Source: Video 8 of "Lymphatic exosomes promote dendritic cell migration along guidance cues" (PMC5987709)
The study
The authors collect vesicle fractions from the basolateral culture medium of primary human lymphatic endothelial cells, unstimulated or treated with the inflammatory cytokine TNFα, and test what these fractions do to the shape and migration of mature human monocyte-derived dendritic cells.

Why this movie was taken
It belongs to a set of three (Videos 6-8) comparing vesicle-free supernatant, vesicles from unstimulated cells and vesicles from TNFα-treated cells; this one is the TNFα-vesicle condition. Dendritic cells were mixed with the vesicles and confined in a 6 µm high space under a PDMS roof, with vesicles randomly distributed and no directional guidance cue. Single panel, brightfield, no fluorescent marker. The methods give one image every 60 s; no clock is printed, and the playback timing of this file is not stated. The white bar is a scale bar whose length is not given for the movie. The caption is only "Video 8"; the condition comes from the paper's list of videos.

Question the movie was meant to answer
What shape does a confined dendritic cell take, and how does it move, in the presence of these vesicles?

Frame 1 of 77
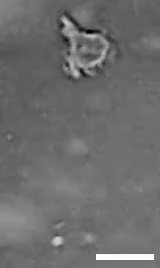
A mature dendritic cell is the migratory messenger of adaptive immunity: it carries antigen out of inflamed tissue, enters lymphatic vessels and travels to the lymph node. CCR7 normally steers it along CCL21 from lymphatic endothelium. Squeezed between two surfaces, dendritic cells are known to crawl with little adhesion, as actin polymerisation pushes out the front and myosin II contraction brings up the rear. Here the 6 µm roof supplies that confinement, and vesicles from TNFα-treated lymphatic endothelium are spread evenly around the cell. They can alter its protrusive activity, but they offer no imposed gradient to follow. Individual extracellular vesicles are generally too small to resolve in brightfield, so the scattered specks cannot be taken for them.

At the start the cell is already protruding, but from more than one place. A compact, rounded body extends one thick, blunt process from one corner, while a cluster of shorter, ragged projections emerges from roughly the opposite end of the same flank; the remaining margin is comparatively smooth. The cell therefore has an uneven distribution of protrusions without an obvious single front. Whether these are competing leading edges, or whether one is a retracting tail, cannot be decided from a still image, nor can any effect of the vesicles.

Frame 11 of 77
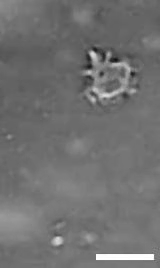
The dendritic cell has moved by roughly one body width, and its motion settles part of the earlier ambiguity: the thick corner process acts as a trailing tail. Its tip stays almost in place while the body advances away from it, stretching the process; the tip is then drawn in, fastest around frames 6 to 8, leaving a short stub. This fits a rear that holds briefly and is then pulled in, probably by myosin II contraction, though tail adhesion and actomyosin are not visible here.

On the advancing side, a faint, thin veil extends beyond the body rim, probably an actin-rich lamellipodial sheet. Shorter projections come and go around the margin, including one where the early ragged cluster sat. By frame 11 several spikes radiate from most sides, so protrusion is no longer focused on one front even though the cell has made net progress. Whether the vesicles drive this restless probing needs the control movies.

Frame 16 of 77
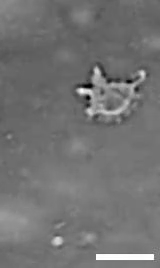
The dendritic cell repolarises and picks up pace without becoming a simple wedge with one tail. Through frame 13 it still sends spikes from most of its margin and shifts only slightly. In frame 14 many of the rear spikes disappear, the body broadens across its path and its rear edge moves in. By frame 16 the body has advanced about half its width in the earlier direction, led by a thin, changing fringe that is probably actin-driven ruffling.

Three larger processes now stand at the rear and sides. The tips of two stay nearly fixed while the body moves on, so they are probably held briefly at the surface, like the earlier tail. The third lengthens, develops a bulbous tip and swings rearward, which passive trailing alone does not explain; active extension or bending is likely. Front and rear are thus distinguishable while side processes persist. With no imposed gradient, this polarity probably arises within the cell.

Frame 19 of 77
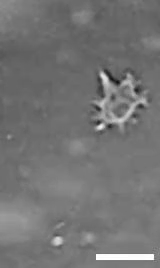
The dendritic cell loses its broad front and returns to probing in many directions, while still creeping forward by about a quarter to a third of its body width. The leading veil spreads widest in frame 17, breaks into looped folds in frame 18 and is gone by frame 19, leaving separate spikes around the former front and both flanks. This suggests that a continuous actin sheet collapsed into local protrusions, although actin is not labelled.

The older processes have different fates. One flank process disappears within a single frame, while a new one appears further forward on that side. The bulb-tipped process fades, perhaps by leaving focus; two parallel fingers stand there in frame 18, and a shorter projection remains by frame 19. The other rear process persists and stretches modestly as its tip lags behind the body, as a weakly held tail would. The cell's rear thus outlasts its front, and net movement continues without a stable leading edge.

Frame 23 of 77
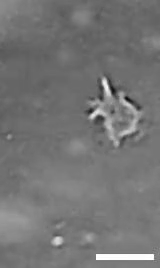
The dendritic cell rebuilds a broad front, then loses it again, advancing by about a third of its body width in the same general direction. A faint veil returns ahead of the rim in frame 20 and spreads around the front and one side as folded lobes by frame 22. By frame 23 only a remnant remains to the side, and the front narrows to a blunt point. Repeated spreading and collapse suggests that cycles of actin-driven protrusion lead this cell, rather than one lasting lamellipodium.

Its rear is steadier. The long tail keeps its tip nearly fixed through frame 22 and thins, then the tip shifts slightly forward, consistent with tension on a weak hold that is starting to yield. On one flank, short spikes give way to a thick side process that forks by frame 22 and leaves separate projections by frame 23. The opposite rear flank becomes smoother, so side probing is now lopsided, but it has not yet redirected the body.

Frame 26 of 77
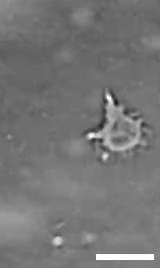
The dendritic cell now brings its rear forward with the body, advancing by about a third of its width. The tail tip, nearly fixed before, moves forward through frame 25 and then stalls. Its base broadens into a cone by frame 26, so the hold has slipped or released without the tail collapsing; rear contraction is the likely driver, though myosin is not visible.

The forked flank process shrinks to a stub in frame 24 and is lost by frame 25, leaving an indented margin. A new bulb-tipped process stands further forward on that flank by frame 26, so the cell replaces side protrusions as it advances. At the front, the blunt point bends sideways and gives way to spikes on several sides in frame 25, then to a rounded rim with faint projections. No broad veil returns. A bright spot just ahead of this rim is probably a protrusion tip with an out-of-focus stalk, but a separate particle or shed fragment cannot be excluded.

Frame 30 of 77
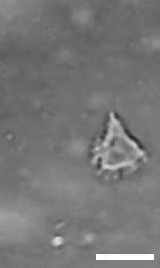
The dendritic cell now takes up a clearer front-rear polarity, becoming a wedge with a broad front and a single pointed rear as it advances nearly half a body width. Its tail moves first: between frames 26 and 27 the tip jumps forward, leaving a blunt stub. This fits release of a weak hold followed by contraction or elastic recoil. The tip then only creeps while the body moves on, drawing the stub back into a tapered cone by frame 30.

A folded fringe, probably actin-driven ruffling, returns ahead of the rim in frame 27 and keeps changing shape through frame 30, so the front is renewed rather than static. The spikes on one rear flank are lost, leaving a straight edge. On the other, the bulb-tipped process shortens, another stands further forward in frame 29, and small lobes replace it by frame 30. No loose particle remains where the bright spot was, which favours a protrusion tip.

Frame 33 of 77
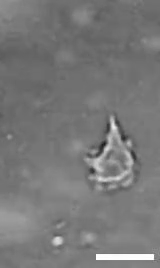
The dendritic cell keeps its front-rear polarity but narrows from a wedge into a teardrop, as its body advances about a quarter of its width and its tail lags. The tail tip barely moves while the cone behind the body thins into a slender process. This is the same hold-and-stretch behaviour seen before the last release, so tension is probably building again at a weakly held rear.

At the front, the fringe breaks into separate lobes in frame 31, then re-forms as a ridge parallel to the rim in frame 32 and a lobed border across the front by frame 33. This looks like ruffling that is rebuilt within a frame or two. The flanks turn over as quickly: one front corner extends a thick process in frame 31 and loses it by frame 32, leaving a rounded side with a small bulb beside it. On the other flank, a bulb-tipped projection shortens and disappears, leaving an indented margin, while a pointed process grows further forward.

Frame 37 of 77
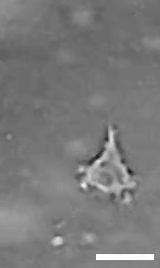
The dendritic cell turns from a teardrop into a triangle: its rear stays a single slender tail, while its front spreads sideways and gathers protrusion at the two corners. The body advances about a quarter of its width, and this time the tail tip creeps forward by nearly as much, in small steps. The stretching proposed at frame 33 has therefore not continued, nor ended in a sudden recoil. The rear is probably slipping on a weak hold as contraction pulls it along.

The lobed fringe fades into patches by frame 34, and only a thin fold appears ahead of the rim in frame 36. The pointed flank process is lost by frame 35, then the corner ahead of it swells outward and by frame 37 carries two bulb-tipped projections. At the opposite corner a short process emerges by frame 36, joined by a bulb-tipped one. Both rear flanks are now almost free of spikes, so protrusive activity, probably actin-driven, is confined mainly to the front but split between competing corners.

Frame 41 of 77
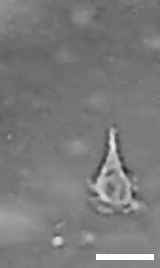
The dendritic cell resolves the competition between its two front corners, and the body advances about a third of its width, veering slightly toward the winner. The losing corner draws its two bulb-tipped projections into a thick lobe in frame 38, and by frame 39 that flank is rounded. The opposite corner throws out a looped fold in frame 38, probably an actin-driven ruffle, and keeps a changing cluster of projections through frame 41. Withdrawing one front while another persists lets a cell turn without any external gradient, though contraction and loss of actin assembly cannot be told apart here.

The winning corner does not stay the only active site: by frame 41 lobed folds again border the whole front, and short projections return on both flanks. The tail tip creeps much less than the body moves, and the rounded body with a narrow neck seen in frame 39 is drawn into a long, smooth teardrop. Hold-and-stretch has thus resumed after the slipping proposed at frame 37.

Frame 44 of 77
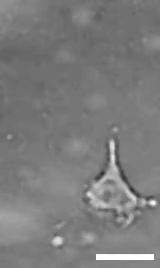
The dendritic cell finally gives way at its rear, and part of the tail tip stays behind. A faint side spur that has stood at the tail tip since about frame 37 keeps its place and shows as a hooked tip in frame 42; by frame 43 the tail has drawn forward from it, leaving a rounded knob that stays put through frame 44. The spur's fixed position while the tail slid past it points to a local attachment that outlasts the rest of the rear's hold. The knob is probably a membrane remnant pulled off as the cell moves away, although a tether too thin to resolve may still join them. The tail end moves further than the body, so the tail shortens.

Meanwhile the body advances only slightly and spreads sideways, from teardrop to triangle. Short spikes ring the front and flanks in frame 42, then folds gather at both front corners in frame 43. By frame 44 one corner has withdrawn its folds, while the previous winner extends a beaded, bulb-tipped process beside a looped ruffle. The smooth, concave edge between this corner and the tail suggests tension along that flank.

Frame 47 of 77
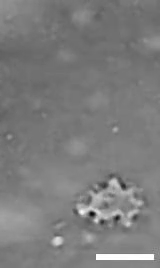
The dendritic cell takes in its tail and, with it, loses its front-rear polarity. The freed tail shortens by similar steps through frame 46, then collapses in frame 47 to a small cone. If frames are a minute apart, this is too gradual for elastic recoil alone, so contraction of the rear, probably by myosin II, is more likely. The knob left behind stays in place as the tail recedes, which favours a detached remnant over a tethered tip.

The body gains only a little ground, so most of this movement is the rear catching up. The previous winning corner shortens its beaded process to stubs, while the opposite corner grows a spike in frame 45 and a thick bulb-tipped process by frame 46. By frame 47 spikes ring the whole margin, including the formerly smooth rear flanks, much as at frame 11. Probing thus spreads around the cell again when the tail is lost, perhaps because the contractile rear no longer suppresses protrusion there.

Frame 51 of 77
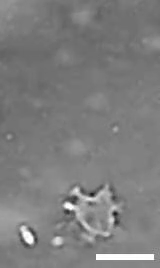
The dendritic cell rebuilds a front-rear axis and turns toward one flank. From frame 48 it clears most of the spikes that ringed it, leaving smoother rims by frame 49. It then draws in the opposite flank and narrows across its path, so the body shifts forward and sideways by about a third to half of its width. The flank it turns toward keeps a thick, bright-tipped process that branches in frame 49, and adds a rearward horn by frame 51. Finger-like folds, probably actin-driven, fan out ahead in frame 50 but are mostly gone by frame 51.

The small rear cone lengthens as the body moves on and its tip lags, so weak hold-and-stretch probably restarts. With the second horn, the rear is now two-pointed.

A smooth, elongated body enters in frame 49 and moves closer without touching the cell. It is far too large for a single extracellular vesicle; it may be a cell fragment, small cell or drifting debris. The flank process was already there, so this body need not explain the turn.

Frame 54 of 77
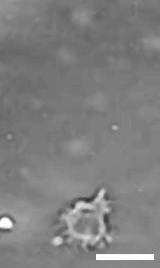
The dendritic cell resolves its two-pointed rear into a single tail while creeping about a quarter of its width forward and toward the same flank. The newer horn shortens in frame 52 and is gone by frame 53, and the rear edge beside it flattens. The older tail persists as a slender finger, its tip moving less than the body, so the hold is probably slipping.

The turning-side process spreads into a small cluster in frame 52; a rounded bulb stands there in frame 53, then short spikes in frame 54. Ahead, a fold runs parallel to the rim in frame 52, probably an actin-driven ruffle, but breaks up into radial spikes by frame 54. The front has again collapsed into probing while the rear axis survives, as at frame 19.

The elongated body changes orientation and moves away, and the cell does not follow, further weakening it as a cause of the turn. Spikes now reach close to a stationary particle, but contact is unclear.

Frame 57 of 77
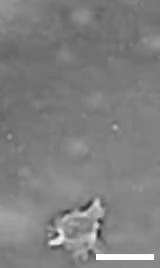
The dendritic cell reorganises its scattered spikes into two competing protrusive sites while its rear catches up. At the front, short spikes give way to lobes and then, by frame 57, to a looped, folded veil, probably actin-driven ruffling. The side away from the turn grows two pointed processes in frame 56 and loses them by frame 57. On the turning side, a hooked loop near the rear corner appears in frame 56 and is gone a frame later, while further forward the margin pushes out to the particle noted at frame 54.

That particle has not moved since the movie began, when the cell was far away, so it is a separate object and not a protrusion tip. The margin meets it in frames 55 and 56, and by frame 57 a thick process that curves outward covers its site. The cell has therefore probably touched the particle, but brightfield cannot show whether it is gripping it or only spreading over it.

The body shifts only slightly, whereas the tail tip moves forward at least as far and its finger shortens into a broad cone. This fits gradual slipping under rear contraction.

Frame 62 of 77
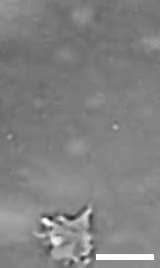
The dendritic cell advances by about a third to a half of its body width, forward and toward the turning flank, and spreads over the particle that its flank reached by frame 57. The bright spot shows at its margin in frame 58 and stays almost fixed as the margin moves past it, ending well inside the cell outline. A particle held to the surface while the cell glides over or under it would behave this way. Engulfment is also possible at this stage, since the cell has not yet moved far enough to carry it away.

Just behind it, new stubs grow into a long, pointed process by frame 60, which shortens by frame 62 while a thinner finger emerges further forward. Meanwhile the frontal veil breaks into spikes and a transient thick process, so the front has collapsed into probing once more.

The tail tip creeps forward less than the body and sharpens, consistent with slipping on a weak hold. The margin between tail and flank process becomes a deeper, smooth arc, suggesting cortical tension between two points of resistance.

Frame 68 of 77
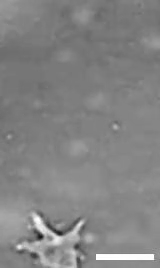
The dendritic cell changes from a body fringed with spikes into a star with a few thick arms, its rear edge advancing by about a third of a body width. On the turning flank, the pointed process and finger collapse into looped folds in frame 63. A blunt process replaces them, thickens from frame 66 and lengthens rearward through frame 68. Its tip moves against the body's advance, so it is actively extending, probably by actin assembly, rather than trailing. A second process grows out on the same flank in frames 67 and 68.

The tail tip creeps forward less than the body, so the tail is drawn into a slender arm. Between the two rear arms, the margin becomes a smooth, deep arc, consistent with cortical tension.

The bright spot inside the cell stays nearly fixed as the rear margin approaches it, which now favours an overrun, surface-bound particle over one engulfed and carried. Two other objects the cell had covered fit this: a blurred one beside the rear from about frame 64 and a small rod between the rear arms by frame 68, each where it stood before the cell arrived. The cell thus crawls past obstacles without dislodging them.

The front is leaving the field, so its activity can no longer be judged.

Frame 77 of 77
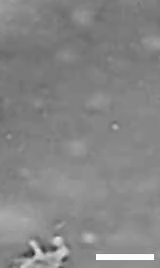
The dendritic cell dismantles both rear arms as it leaves the field, its visible rear edge advancing by about half a body width. The flank arm becomes longer and thinner in frame 69, then collapses by frame 71 into a looped fold, so active extension gives way to retraction within a frame or two. A bright stub in frames 71 and 72 lies over the particle, so it is probably the particle together with membrane drawn against it. The tail tip holds through frame 71, then moves forward and shortens to a blunt corner by frame 77, fitting another release with probable myosin II-driven contraction. A new flank process stands by the end.

The bright spot emerges at the receding rear margin around frame 74, at its original position. This strongly supports an overrun, surface-bound particle rather than one engulfed and carried.

Throughout this movie, the confined cell remakes its protrusions while keeping a broadly persistent course. Internally generated polarity could explain this without a gradient. The single cells in the two companion movies, without vesicles and with vesicles from unstimulated cells, also travel but grow no comparably lasting, slender tail, which fits a vesicle effect on shape without establishing one.

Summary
The confined dendritic cell crawls by coupling restless protrusion at the front, probably actin-driven, to a weakly held tail that is periodically pulled in, probably by myosin II. At one image per minute, 77 frames would span about 76 minutes, but the playback timing is unconfirmed. The cell draws in its first tail around frames 6-8 and radiates spikes by frame 11. Through frames 14-26 it repeatedly builds and loses a broad veil while advancing, then becomes a wedge (frame 30), teardrop (33 and 41) and triangle (37). The tail leaves a knob behind in frames 42-43 and collapses by frame 47, when spikes again ring the margin. The cell repolarises with a turn by frame 51, forms thick rear arms by frame 68, and retracts them while leaving the field by frame 77. Its track to about frame 56 is fairly direct but curved (net distance about 0.8 of path length, sampled every five frames), and the later course continues toward the turning side. With no imposed gradient, polarity is probably generated internally.

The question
The cell has no fixed shape. It alternates between a compact body with several dynamic protrusions (frames 11, 23, 47, 54, 68) and a polarised form with one slender tail (30, 33, 41). It moves by irregular advances while its tail holds, stretches, slips or releases (26-27, 42-47, 69-77). Net migration persists despite repeated loss of the front.

The companion movies, taken in the order listed (6 vesicle-free, 7 unstimulated vesicles), each show one main cell. The vesicle-free cell is compact and mostly smooth, with few small projections; it travels, leaves most of the field and returns. The cell with unstimulated vesicles carries short spikes on a mostly rounded body, with brief pointed extensions, and crosses on a nearly straight path. The present cell makes the longest-lasting tail and the most elaborate arms, yet covers ground no faster (about 4 against 5 image units per frame, if intervals match). This fits TNFα vesicles promoting protrusion and elongation rather than simply switching on movement. One cell per condition, with differing focus and contrast, cannot establish that effect.

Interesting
1. The tail's knob stays almost in place from frame 43 to frame 77, where a side spur had stood since about frame 37. It may be a shed membrane remnant. Other migrating cells leave vesicular migrasomes at the tips or junctions of retraction fibres, and these can carry signals to other cells (PMC11473597). Detachment is likely here; identity, content and function are unknown. Membrane dye, tetraspanin markers and electron microscopy could test this.

2. The cell overruns a bright particle (frames 57-74) and leaves it at its original position; a small rod and a blurred object are covered and uncovered likewise. The vesicle-free cell of Video 6 also passes over a fixed particle, so this is not special to the vesicles. Uptake and transport are therefore unlikely. The objects may be firmly attached or above or below the cell, and maturing dendritic cells down-regulate endocytosis (PMC7395046). Confocal imaging with labelled, loose or surface-bound beads, using immature and mature cells, would distinguish these.

3. Tail collapse coincides with all-round spiking at frame 47, yet tail release at frame 27 precedes a polarised wedge. A contractile rear may restrain local protrusion, but the link is tentative: in collagen, dendritic cells with impaired RhoA-dependent rear retraction kept qualitatively normal front protrusions (PMC12456409). Imaging actin and myosin II across many cells, with local optogenetic RhoA activation or inhibition of contractility, could test it.

